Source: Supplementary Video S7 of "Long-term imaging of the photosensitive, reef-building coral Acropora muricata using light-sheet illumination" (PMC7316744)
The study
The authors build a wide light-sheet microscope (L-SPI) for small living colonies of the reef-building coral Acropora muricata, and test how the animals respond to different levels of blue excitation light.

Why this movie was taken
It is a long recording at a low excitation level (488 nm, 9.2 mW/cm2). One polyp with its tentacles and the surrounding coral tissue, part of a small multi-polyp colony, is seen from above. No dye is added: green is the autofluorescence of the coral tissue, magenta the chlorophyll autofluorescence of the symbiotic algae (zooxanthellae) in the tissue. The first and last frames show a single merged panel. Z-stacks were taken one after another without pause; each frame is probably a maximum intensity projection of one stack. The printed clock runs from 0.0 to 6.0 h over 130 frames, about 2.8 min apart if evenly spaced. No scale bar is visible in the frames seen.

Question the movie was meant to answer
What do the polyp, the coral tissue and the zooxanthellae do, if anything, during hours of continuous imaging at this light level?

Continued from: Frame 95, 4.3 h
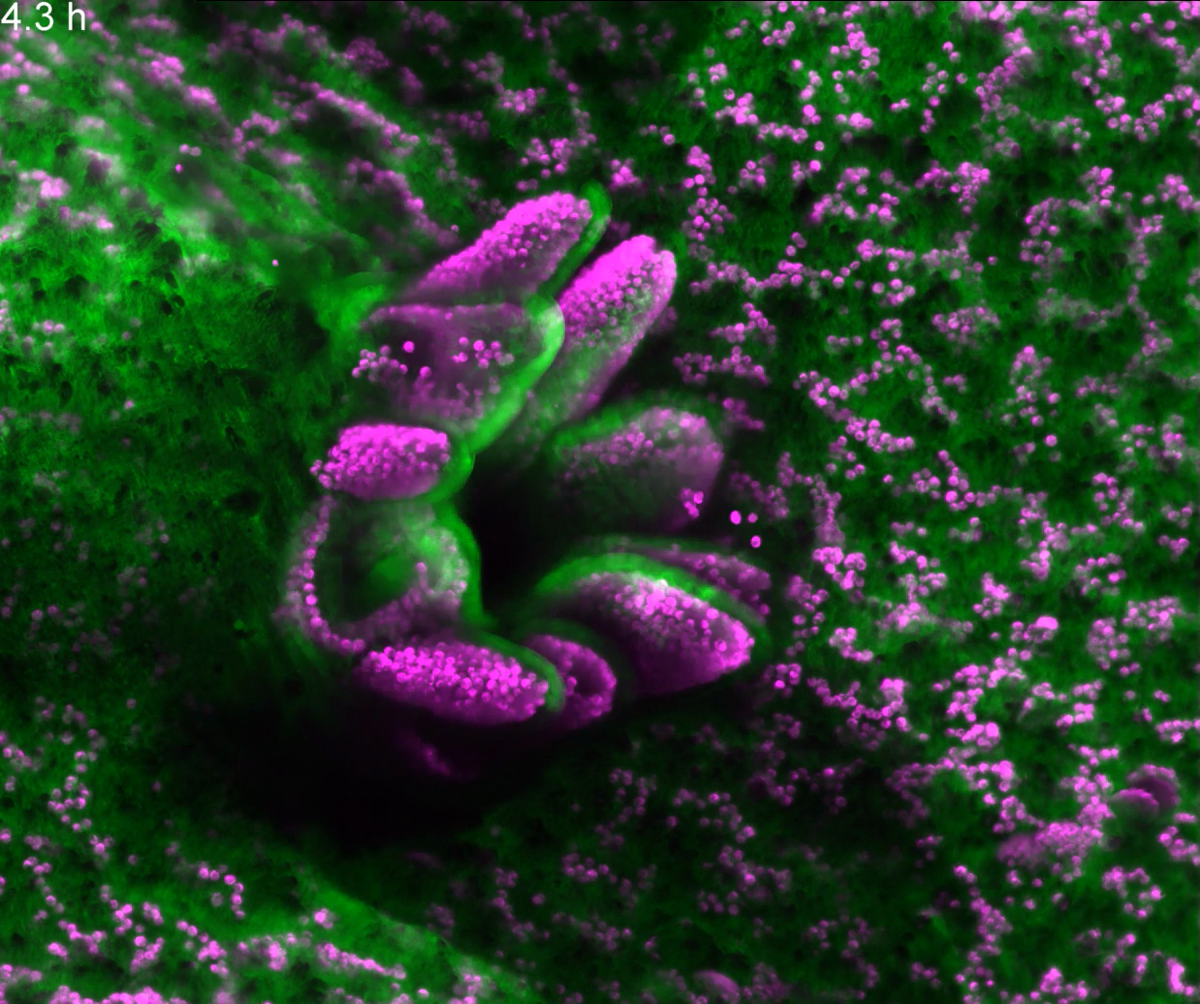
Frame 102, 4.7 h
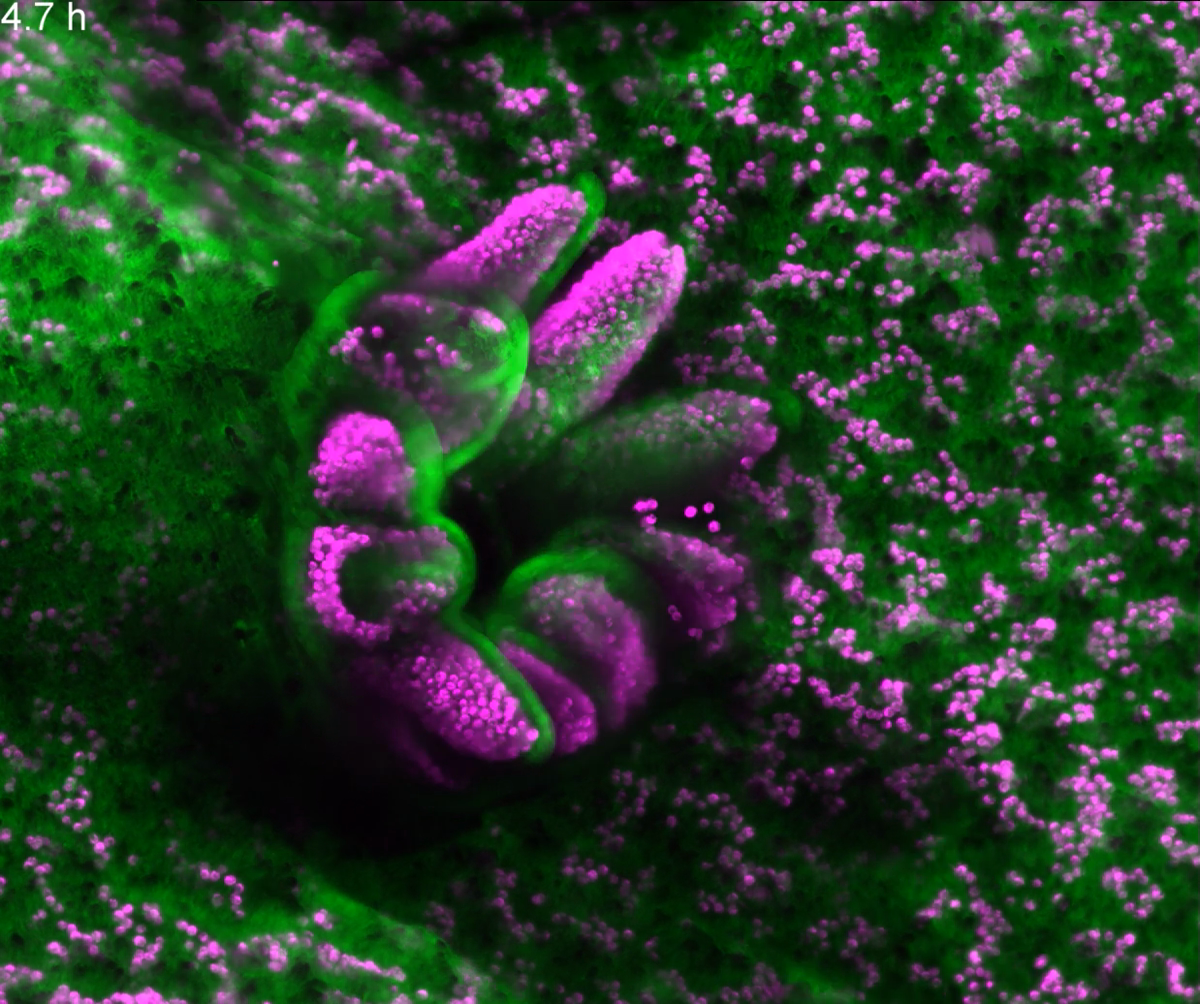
The polyp stays open and quiet until 4.6 h, then pulls in about half of its crown within a stack or two. Early on, the swollen tentacle shrinks and its lining algae crowd into a thicker band, while the longest tentacle re-extends. This opposite pairing fits fluid passing through the shared gut cavity, though it does not prove it. The tentacle behind the broad curling one draws back at 4.5 h and recovers.

By 4.7 h the broad upper and small central tentacles round up, the broad one opposite curls down, and the central gap narrows. The longest tentacle and the upper two stay extended, so this is a regional contraction, less widespread than at 2.9 h; its trigger is unknown.

The bright particles shift inward while the longest tentacle holds its reach, as a mucus strand drawn by neighbouring tentacles or cilia might. The lowest tentacle's chlorophyll signal dims and then returns, favouring rotation or shadow over algal loss. Loose algal balls come and go, but coenosarc clusters persist.

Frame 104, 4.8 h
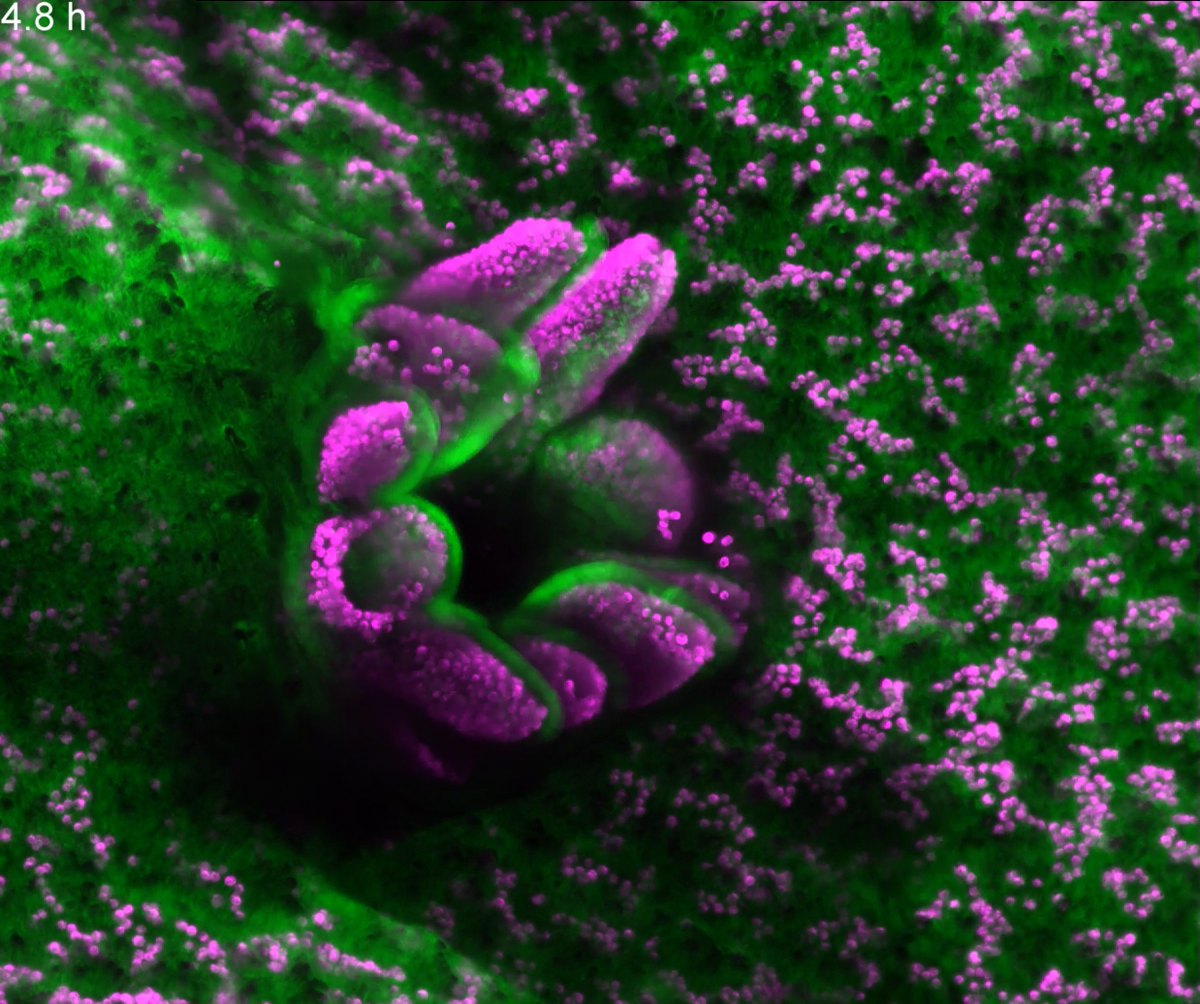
The polyp releases the 4.7 h regional contraction within about two stacks, but another part of the crown now contracts, so activity moves between tentacles instead of building into withdrawal. The broad curled tentacle uncurls steadily and points outward, partly covering the one behind it, as expected when longitudinal muscle on the bent side relaxes. The broad upper tentacle first folds back from the central gap, then unfolds toward its neighbours; the uppermost shortens and thickens.

The longest tentacle keeps its reach for the first stack, then collapses to a rounded dome within minutes. Longitudinal muscle probably shortens it, displacing fluid into the gut cavity; whether that fluid fills the uncurling tentacle cannot be seen. Coenosarc clusters reappear where its tip lay, again showing cover rather than loss.

The bright particles shift slightly outward, keeping much the same spacing, while that tentacle pulls in. This supports a shared mucus strand over embedded algae. There is still no visible bleaching.

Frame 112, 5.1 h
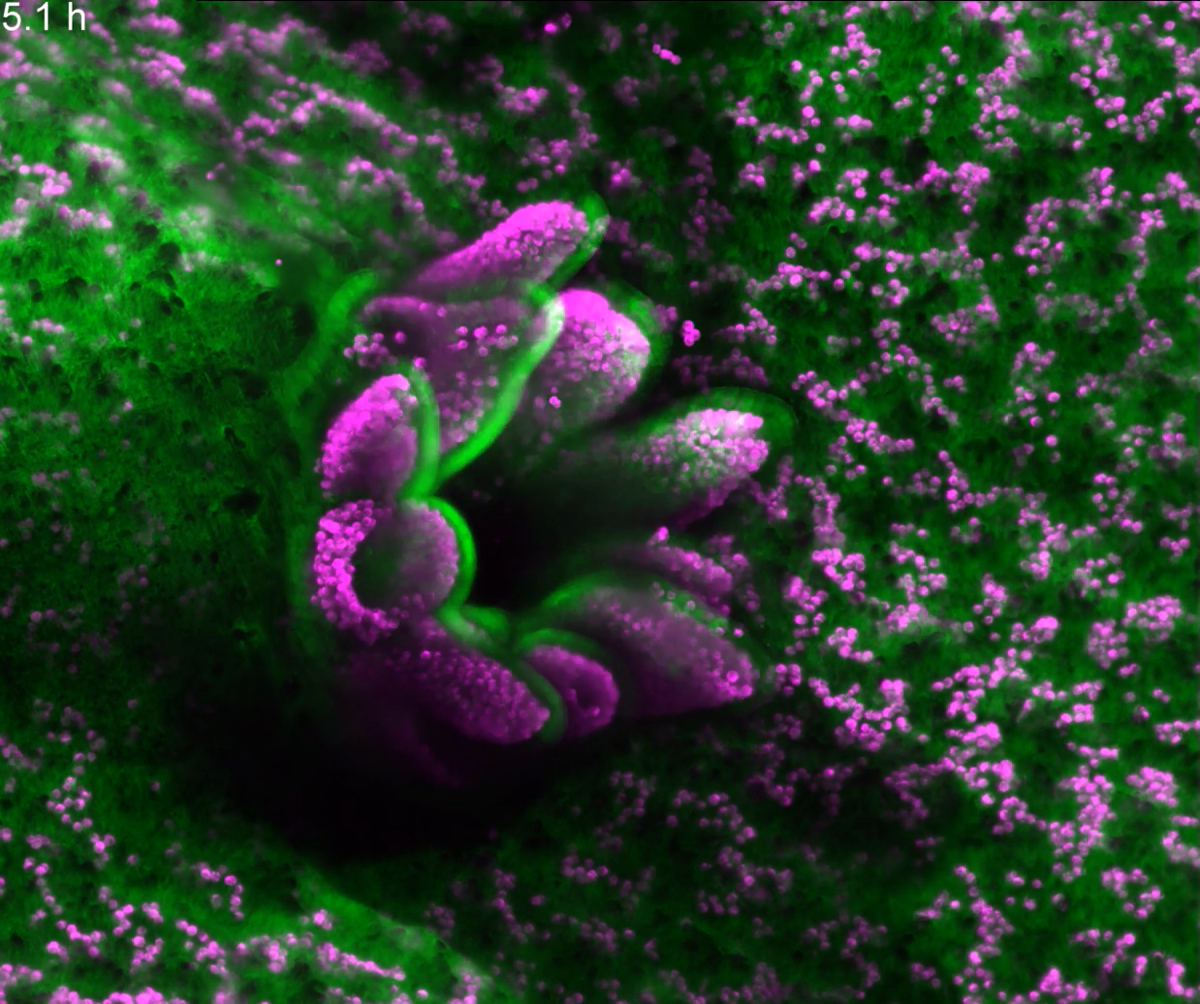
The polyp re-extends its longest tentacle within about two stacks of its collapse and keeps it out, apart from a partial shortening at 4.9 h that recovers by 5.0 h. Its wall stretches from a dome back into a tapered tube, as expected when longitudinal muscle relaxes and fluid returns. The small central tentacle also lengthens. The tentacle beside the longest shortens slightly, then rounds into a stub in the last few minutes, while the one behind the broad curling tentacle briefly draws inward and recovers. Contraction thus still passes between tentacles without becoming a withdrawal.

The bright particles hold their places while the longest tentacle re-extends beside them. They then travel inward by roughly ten algal diameters within two stacks, gather over the central gap by 4.9-5.0 h, and largely leave it. Motion independent of the nearby tentacles is further evidence against embedded algae. Cilia may be carrying mucus toward the mouth, as corals do when feeding, but the mouth is hidden and no swallowing is seen; dispersal or sweeping away would fit too.

A compact algal ball passes over the coenosarc at 5.0 h, but the fixed clusters persist without visible bleaching.

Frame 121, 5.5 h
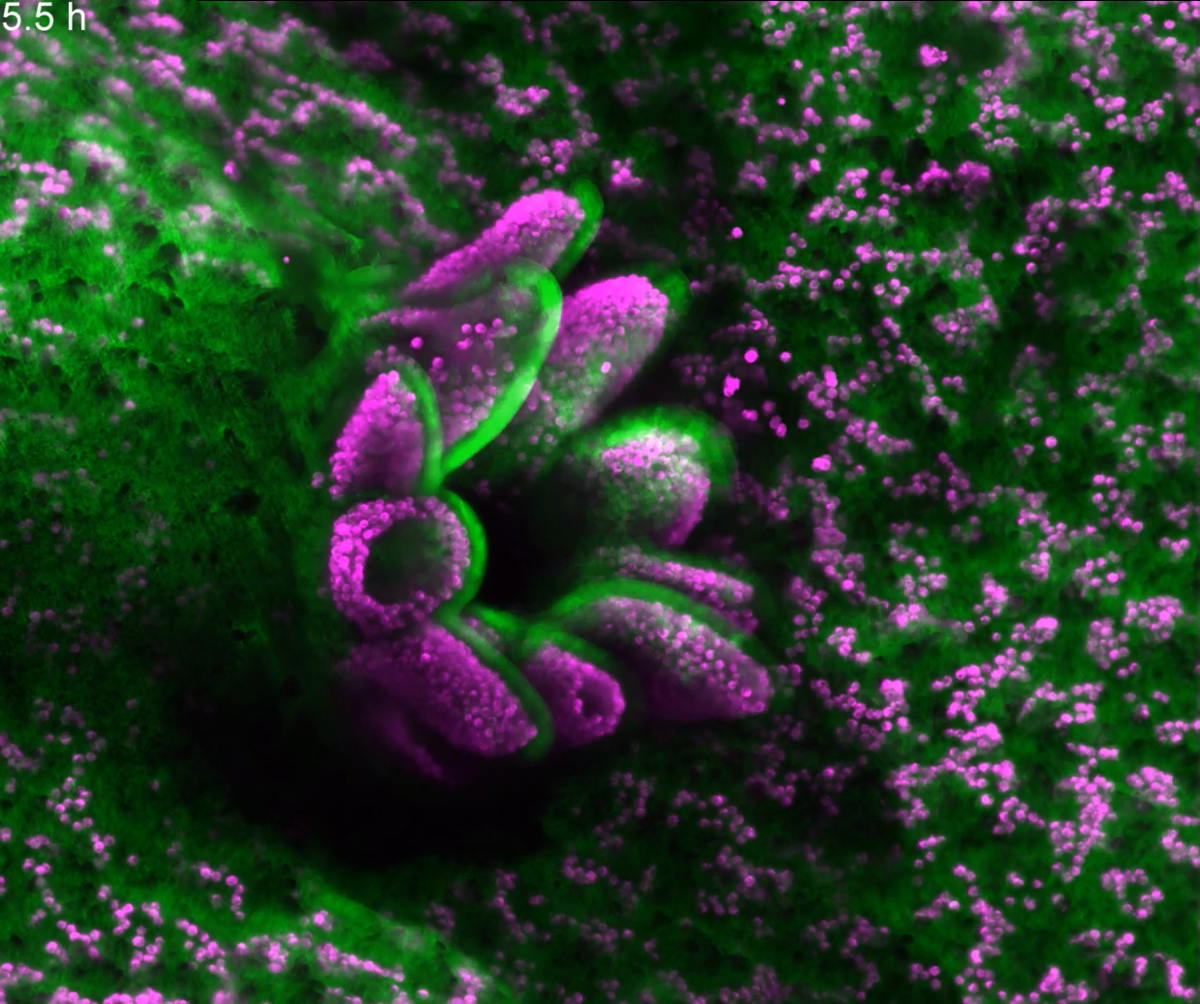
The polyp holds a mostly open crown while two neighbouring tentacles contract in turn. The tentacle beside the longest re-extends within a stack or two, shortens again to a stub behind the broad upper one at 5.3 h, and is out once more by 5.4 h. The longest then shortens into a rounded dome at the very end. Its algae crowd together as the wall shortens, while neighbouring tentacles stay out, so this is again local contraction, probably of longitudinal muscle. The tentacle between the small central and lowest ones turns until its one-sided band of algae forms a nearly complete ring, which suggests an end-on view of an alga-poor tip rather than algal movement or loss.

Bright particles reappear over the broad curling tentacle and the central gap, then turn up near the longest tentacle's tip by 5.4 h and beyond it by 5.5 h. If they are the same group, this net outward travel weakens the earlier idea of carriage toward the mouth; mucus clearance by cilia or water flow now fits better. The coenosarc clusters persist, with no visible bleaching.

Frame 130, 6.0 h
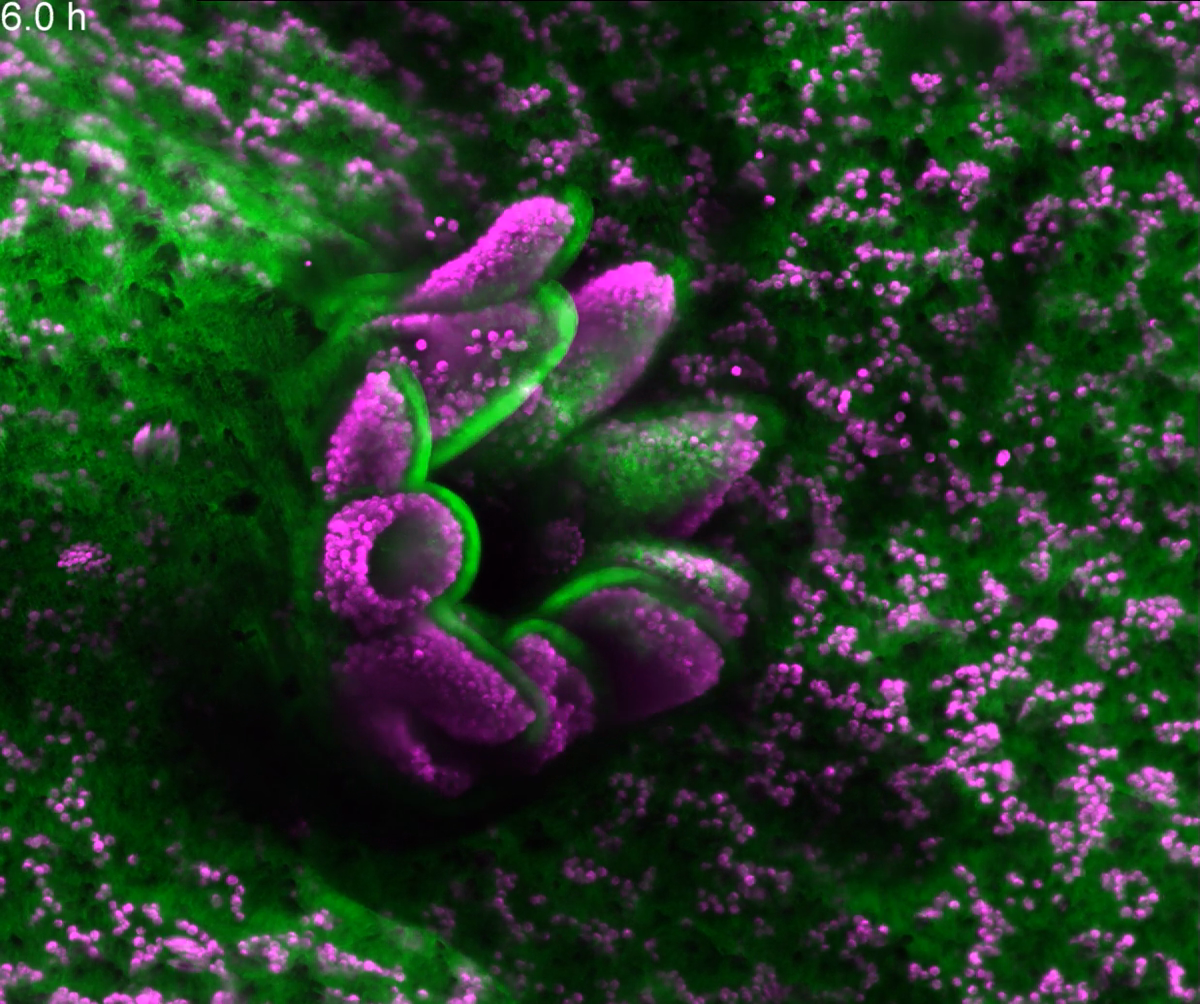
The polyp ends six hours still open and still moving its tentacles locally. The longest tentacle stretches from a dome back into a tapered tube within a few stacks and stays mostly out, as expected when longitudinal muscle relaxes and fluid returns. The one beside it rounds to a blunt stub at 5.6 h and again at 5.8 h, re-extending each time, while the uppermost and broad upper tentacles barely move. On the opposite side, the broad tentacle shortens and curls by 5.9 h, then begins to reopen, while its small neighbour with ringed algae turns narrow, so contraction passes along the crown again.

A dim, alga-bearing knob appears in the central gap at 5.8 h and stays there, unlike the drifting balls. It may be a small inner tentacle rising, or an algal clump held near the unseen mouth.

The bright particles shift about beyond the longest tentacle, swelling to a cluster of about twenty at 5.7 h and ending scattered over the coenosarc, while two loose algal balls appear, one striped by movement. The coenosarc beyond that tentacle dims, probably from shadow or overlying mucus, but the fixed clusters keep their pattern. This light level caused no visible bleaching or lasting withdrawal, although subtler effects remain possible.

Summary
The polyp's hollow tentacles work as hydrostats: muscle probably bends and shortens them, while fluid from the shared gut cavity re-extends them. Algae in their walls crowd together or spread apart as they move. The polyp began bunched at 0.0 h, splayed by 0.3 h and exposed further tentacles by 0.6–0.7 h. It then kept an open crown, with tentacles curling, collapsing and recovering within minutes. Most tentacles pulled in together at 2.9 h, probably coordinated by the nerve net, but reopening began by 3.0 h. Smaller groups contracted at 3.1 h and 4.7 h and released within a few stacks, and neighbours contracted in succession near 4.0 h. At 6.0 h the polyp was still open and moving. Most of the coenosarc moved less than half an algal diameter, although the flank on the polyp's shaded side crept by about one. Chlorophyll-bearing particles moved independently of the tentacles from about 1.2 h, perhaps in mucus, and loose algal bodies came and went.

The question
During six hours at this light level, the polyp opened, stayed active and recovered from each contraction. The coenosarc showed no visible tearing or retreat. Most zooxanthellae kept their places: among those followed from 1.5 to 6.0 h, the typical shift was about a third of a cell diameter, and the largest about one. The 0.0, 0.7 and 6.0 h frames show the opening and the persistent clusters; 2.9 and 4.7 h show the strongest contractions, and the 3.0 and 4.8 h frames their release. The movie therefore answers clearly what is visible: no lasting withdrawal and no widespread algal loss. The authors' brighter recordings differ: a polyp opened at this level but drew its tentacles into lasting stubs at 59.7 mW/cm2, and tissue ruptured after 9 h at 47.8 mW/cm2. So this level is far better tolerated, but with one polyp and no dark comparison, light-triggered contractions, minor shedding and reduced photosynthesis remain possible.

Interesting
First, compact balls of round, alga-sized cells repeatedly drift over the coenosarc, with two bodies visible at 6.0 h. They could be expelled symbionts, which A. muricata releases even without heat stress [PMC4262390], or small alga-hosting animals. I am confident they are loose, but not of their source, and one moving body may be imaged more than once in a stack. Collecting them for microscopy and genotyping, and counting them at several light levels, would test this.

Second, the coenosarc's tissue autofluorescence away from the polyp drops about 10% in the first hour and only slowly after that, to about 19% by 6.0 h. Limited bleaching of fluorescent proteins fits, but confidence is low, because focus and display scaling could contribute. The algae cannot be judged this way: their signal also falls slightly at first, then jumps with its background in one stack at 1.4 h, an imaging change. Raw intensities, dark recovery and chlorophyll fluorometry would help.

Third, contraction is usually local, but neighbours sometimes follow one another within a stack, as at 1.3–1.4, 1.8 and 4.0–4.1 h, and one tentacle may swell as another shortens, as at 4.3 h. Nerve signals could link the first and fluid exchange through the gut cavity the second. I am fairly sure of local control, much less of either coupling. Faster imaging, tentacle volumes in 3D and tracer in the gut could test them.

